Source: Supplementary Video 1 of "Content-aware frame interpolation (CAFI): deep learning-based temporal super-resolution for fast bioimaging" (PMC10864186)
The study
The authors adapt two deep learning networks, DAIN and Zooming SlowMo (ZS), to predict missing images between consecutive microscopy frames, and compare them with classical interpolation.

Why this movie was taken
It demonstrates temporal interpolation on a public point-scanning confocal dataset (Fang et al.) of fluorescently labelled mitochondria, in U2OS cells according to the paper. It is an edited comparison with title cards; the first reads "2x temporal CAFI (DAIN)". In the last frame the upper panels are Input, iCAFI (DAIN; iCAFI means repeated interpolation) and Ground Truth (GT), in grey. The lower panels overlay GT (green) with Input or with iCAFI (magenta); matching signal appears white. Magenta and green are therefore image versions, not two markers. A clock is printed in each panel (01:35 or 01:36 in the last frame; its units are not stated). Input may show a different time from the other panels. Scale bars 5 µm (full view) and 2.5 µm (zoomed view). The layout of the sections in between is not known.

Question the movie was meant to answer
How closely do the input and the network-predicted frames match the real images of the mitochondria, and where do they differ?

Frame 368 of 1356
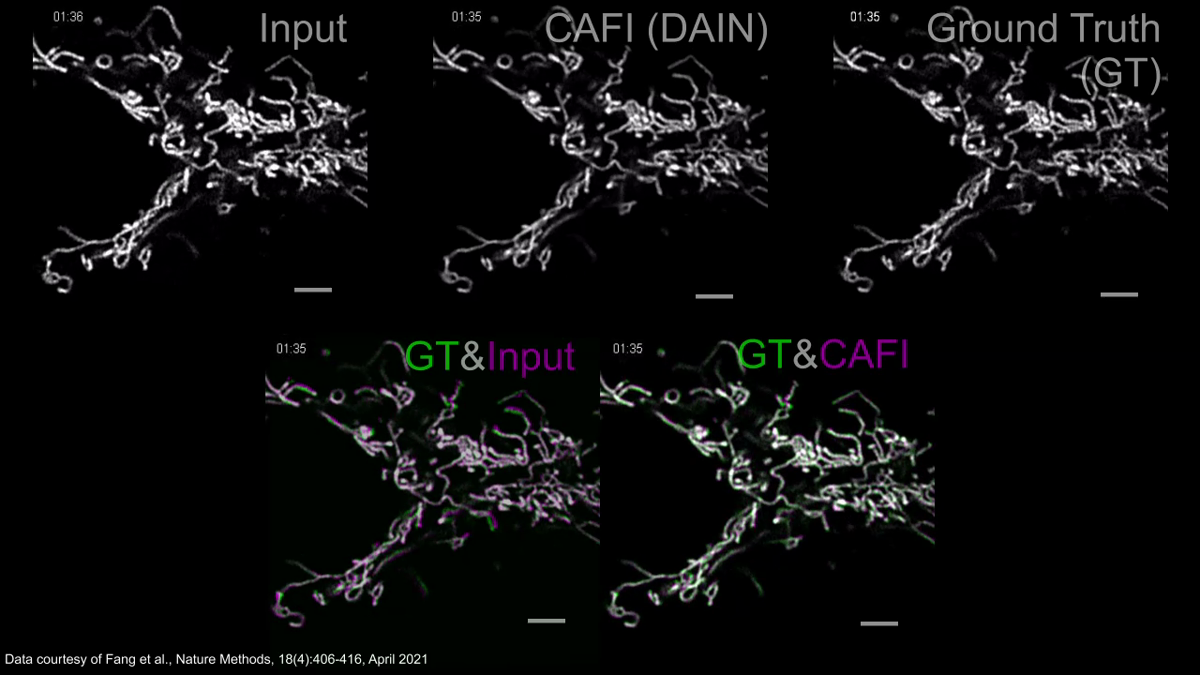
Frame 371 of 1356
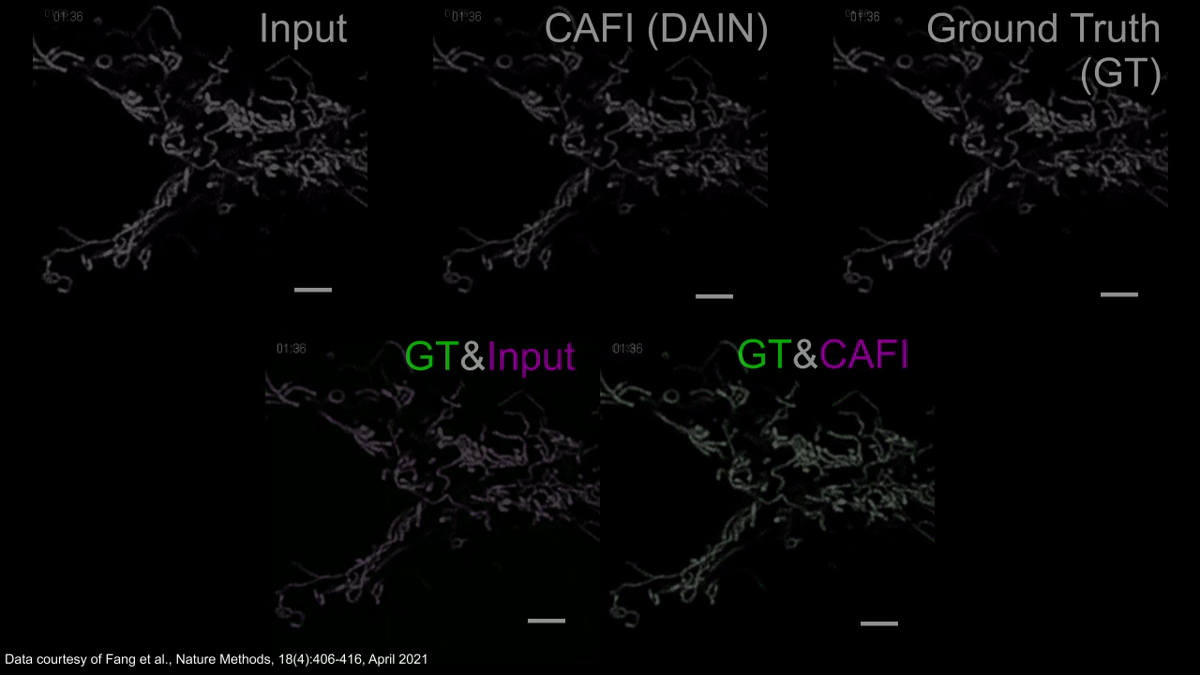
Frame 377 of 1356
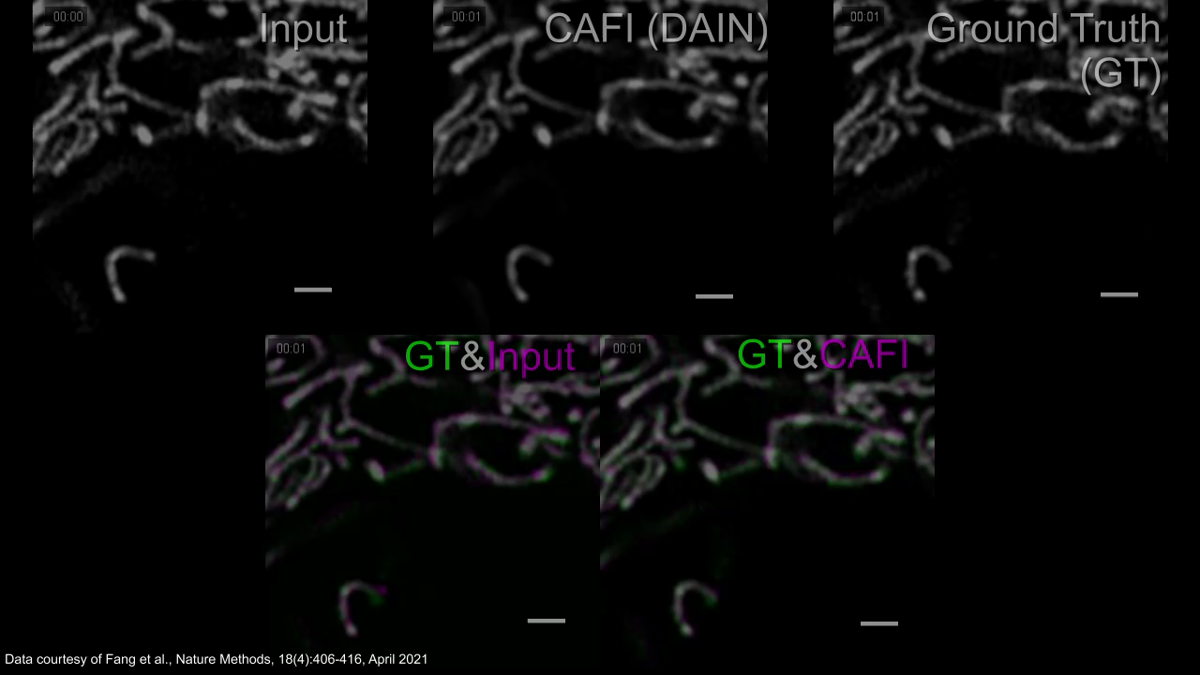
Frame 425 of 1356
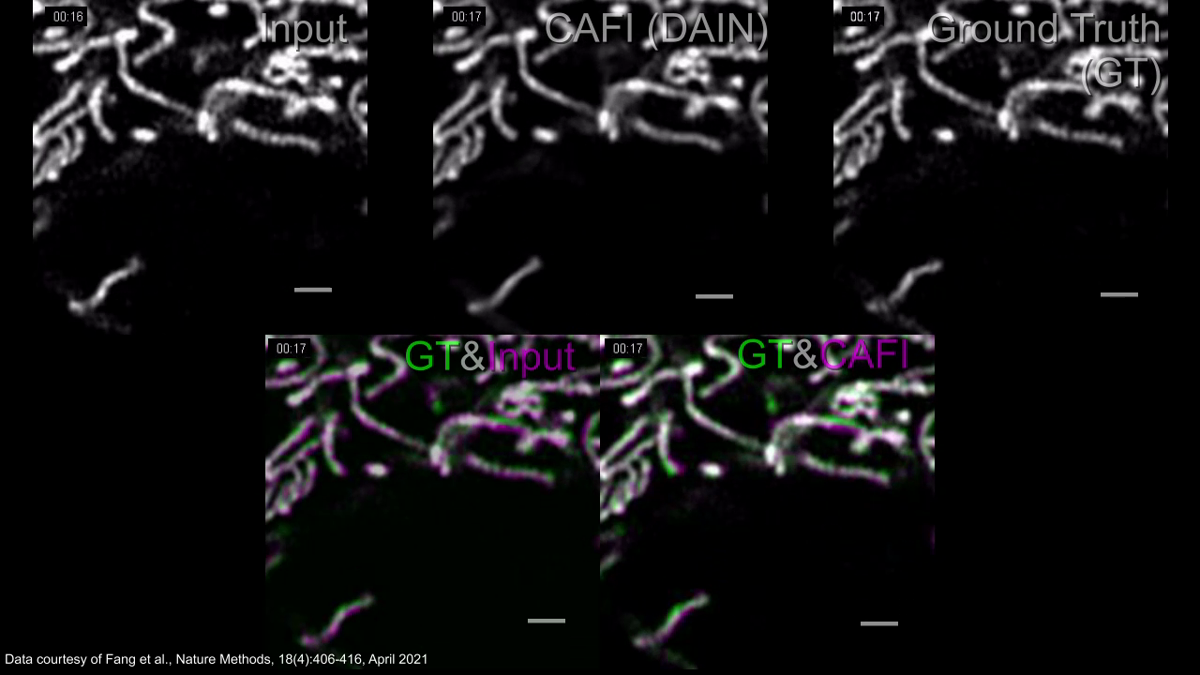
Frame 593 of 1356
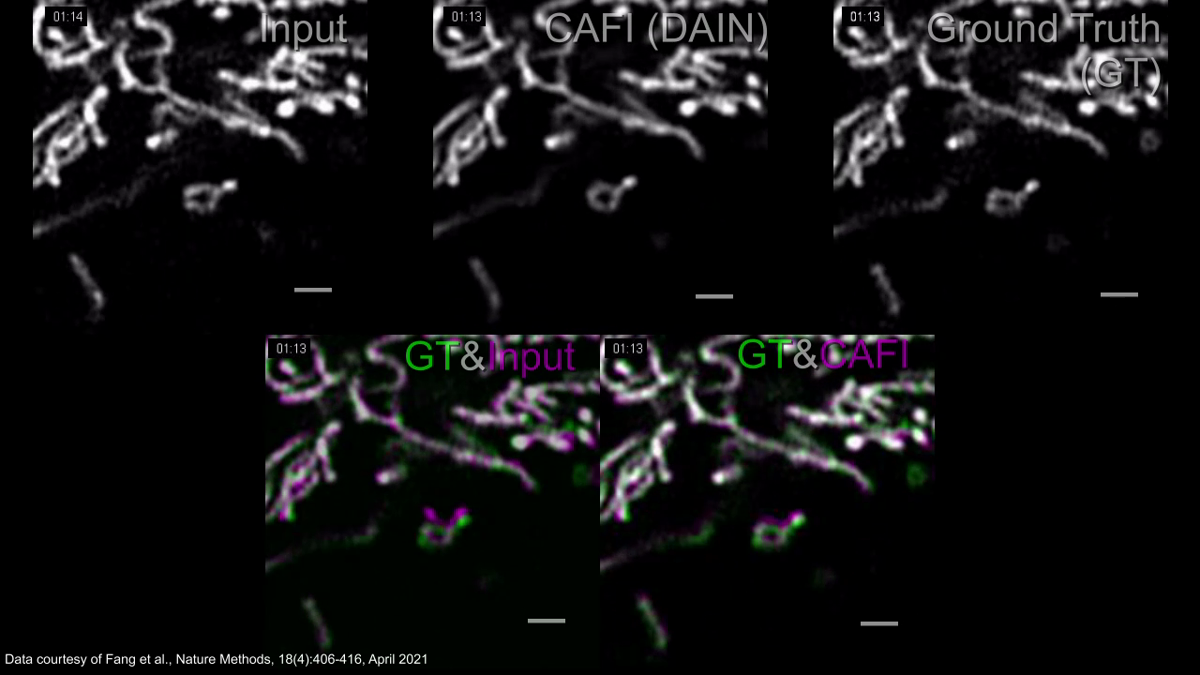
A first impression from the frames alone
A loop opens, its freed arm joins a neighbouring link, and the loop's other side then lets go. The loop's lower arc separates from its corner at 00:02-00:03 and does not rejoin it. It meets the junction's link by about 00:48, and the upper side is free by 00:53. The end state is one long tubule with changed partners. Division, fusion and a second division would explain the order. Release soon after joining, close to the new joint, suggests that fission and fusion were coupled or that the new joint loaded the old one. Only two-dimensional continuity is seen, so apposition is not excluded.

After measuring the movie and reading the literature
A mitochondrial rod swaps partners at a junction
In one event in one living cell, a short mitochondrial rod that was free at both ends lined up with a neighbouring tubule at a junction at about the time that tubule lost its bright link to its former partner, but the movie cannot show whether the membranes fused or which change came first.

Mitochondria in cultured cells continually divide, join and pull out thin tubules. The question is whether this close-up shows a loop opening, its freed arm joining a neighbouring link, and the loop's other side then letting go. It is one event in one cell, and the decisive tests of fusion, marker transfer and depth, cannot be run here.

A partner change is seen in acquired images rather than network-predicted ones. At the start a bright corner joins a left-hand link to the upper side of a loop; at the end the link runs smoothly into the former lower arc, while the upper side ends in its own tip.

The story needs three corrections. First, the lower arc was never firmly attached to the corner in the recording: at clock 0 the connection was 0.32 of rod brightness, against 0.61 inside the rod. Second, the clearer separation is at the arc's right end, from 0.40 at 00:02 to 0.02 at 00:04, though that contact was also weak at clock 0. The "arm" was then a rod free at both ends for about 40 frames. Third, the order is not secure. Link-to-rod connectivity steps up at 00:47 (46-48) and link-to-upper steps down at 00:49 (46-53); joining is first in about 90% of resamplings, but other settings and the replay put both at 00:47. A gap reappears at 00:53, and firm continuity begins only at 00:55-00:57, after the upper side has mostly let go. The joint weakens again near 01:31.

I tested whether the joined pieces move together. They did not measurably, but neither did two points on the same rod, so the test is silent. Rod and link did become similar in brightness (ratio 1.78 before, 0.88 after), which fits mixing but also focus or stretching.

The best account is ordinary remodelling at a branch site, probably with fusion, helped by a thin tail. Apposition is a serious rival: a dim film covers the joint throughout, in one plane with one marker. Mechanical loading and coupled fusion and fission are untested.

The source paper does not describe or plot the event; its mitochondrial figures zoom elsewhere or use another sequence. The one other movie opened shows lysosomes.

Fission followed by fusion is a common paired sequence, tip-to-middle fusion dominates in U-2 OS cells, and transient four-way junctions are mentioned in print. This is one ambiguous example of a known kind, useful mainly as a caution when scoring fusion from two-dimensional movies.

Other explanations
1. Apposition or overlap: the rod only lies end-on against the link. FOR: dim film, gaps at 00:53 and about 01:31, no demonstrable co-motion, known false branch points from overlay. AGAINST: smooth alignment for roughly 25-30 clock units; brightness becomes similar. About 0.4.
2. Release by tilt or focus: the upper side stays attached out of plane by the dim sheet. FOR: gradual fall, haze to about 00:59. AGAINST: the limb was bright before 00:46 and the upper side ends in a clear tip by 00:53. About 0.3 for the release step; can coexist with rival 1.
3. Thin dynamic tubules pulled from the corner move the joint to the rod. FOR: a thin tail extends and shortens at 00:03-00:15, extends again from about 00:26, and is absorbed at 00:57-01:02; such tubules are described. AGAINST: no motor or microtubule marker. Contributor, about 0.4; overlaps the main explanation.
4. The new joint loads the old one, or fusion triggers fission. FOR: steps only 0-3 frames apart. AGAINST: order not robust, one event, no force or protein readout. About 0.07.
5. Interpolation or splice artefact. Rejected: same change in GT and Input. Below 0.03.

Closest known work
Nearest: PMC3359327 (passages opened): paired fission-fusion sequences, including a branched mitochondrion dividing and refusing within 60 s; Fi-Fu most frequent. Same kind of sequence; sampled every 15-20 s. All that is left as new here is one finely sampled view of a link changing partner, without proof of fusion.
PMC9725753 (passages opened): fission and fusion at shared ER nodes in U-2 OS cells, mostly tip-to-middle fusion. Same cell type; has protein markers, absent here.
PMC3486901 (passages opened): tip-to-tip and tip-to-side reactions, degree-4 nodes rare, overlay artefacts.
PMC13545136 (passages opened): four-way junctions occur transiently and resolve rapidly into pairs of three-way ones. Close in topology; mathematical.
PMC7478960 (passages opened): thin tubules extend, retract and fuse. Matches the tail.
PMC10998583 (search abstract only): tension-driven fission of thin tails.
PMC10052876 (search abstract only): fission and fusion factors at branch points and tips.

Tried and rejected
First connectivity run: the rod positive control failed on many frames because an anchor left the rod; corrected in a check (0.66-0.80, one failed frame, 00:55), so a check is not used. Co-motion test: link-rod correlation does not differ from zero when joined, but neither does the within-rod control, so it counts neither way. Brightness ratio: changes across the join but was not timed and cannot separate mixing from focus. Label occlusion: the GT caption covers part of the upper side, so the Input panel was used as a check. Interpolation and splicing: rejected (GT and Input agree). Fade-in: clock 0 was read from later Input frames and normalised. Smoothing, normalisation and windows were varied: a join at 46-47 is stable, the join-release interval is not. The kymograph path jumps to neighbours beyond x about 1075 and was used only near the joint. Searches found no paper on this exact exchange: weak evidence, since only titles and abstracts are searched.

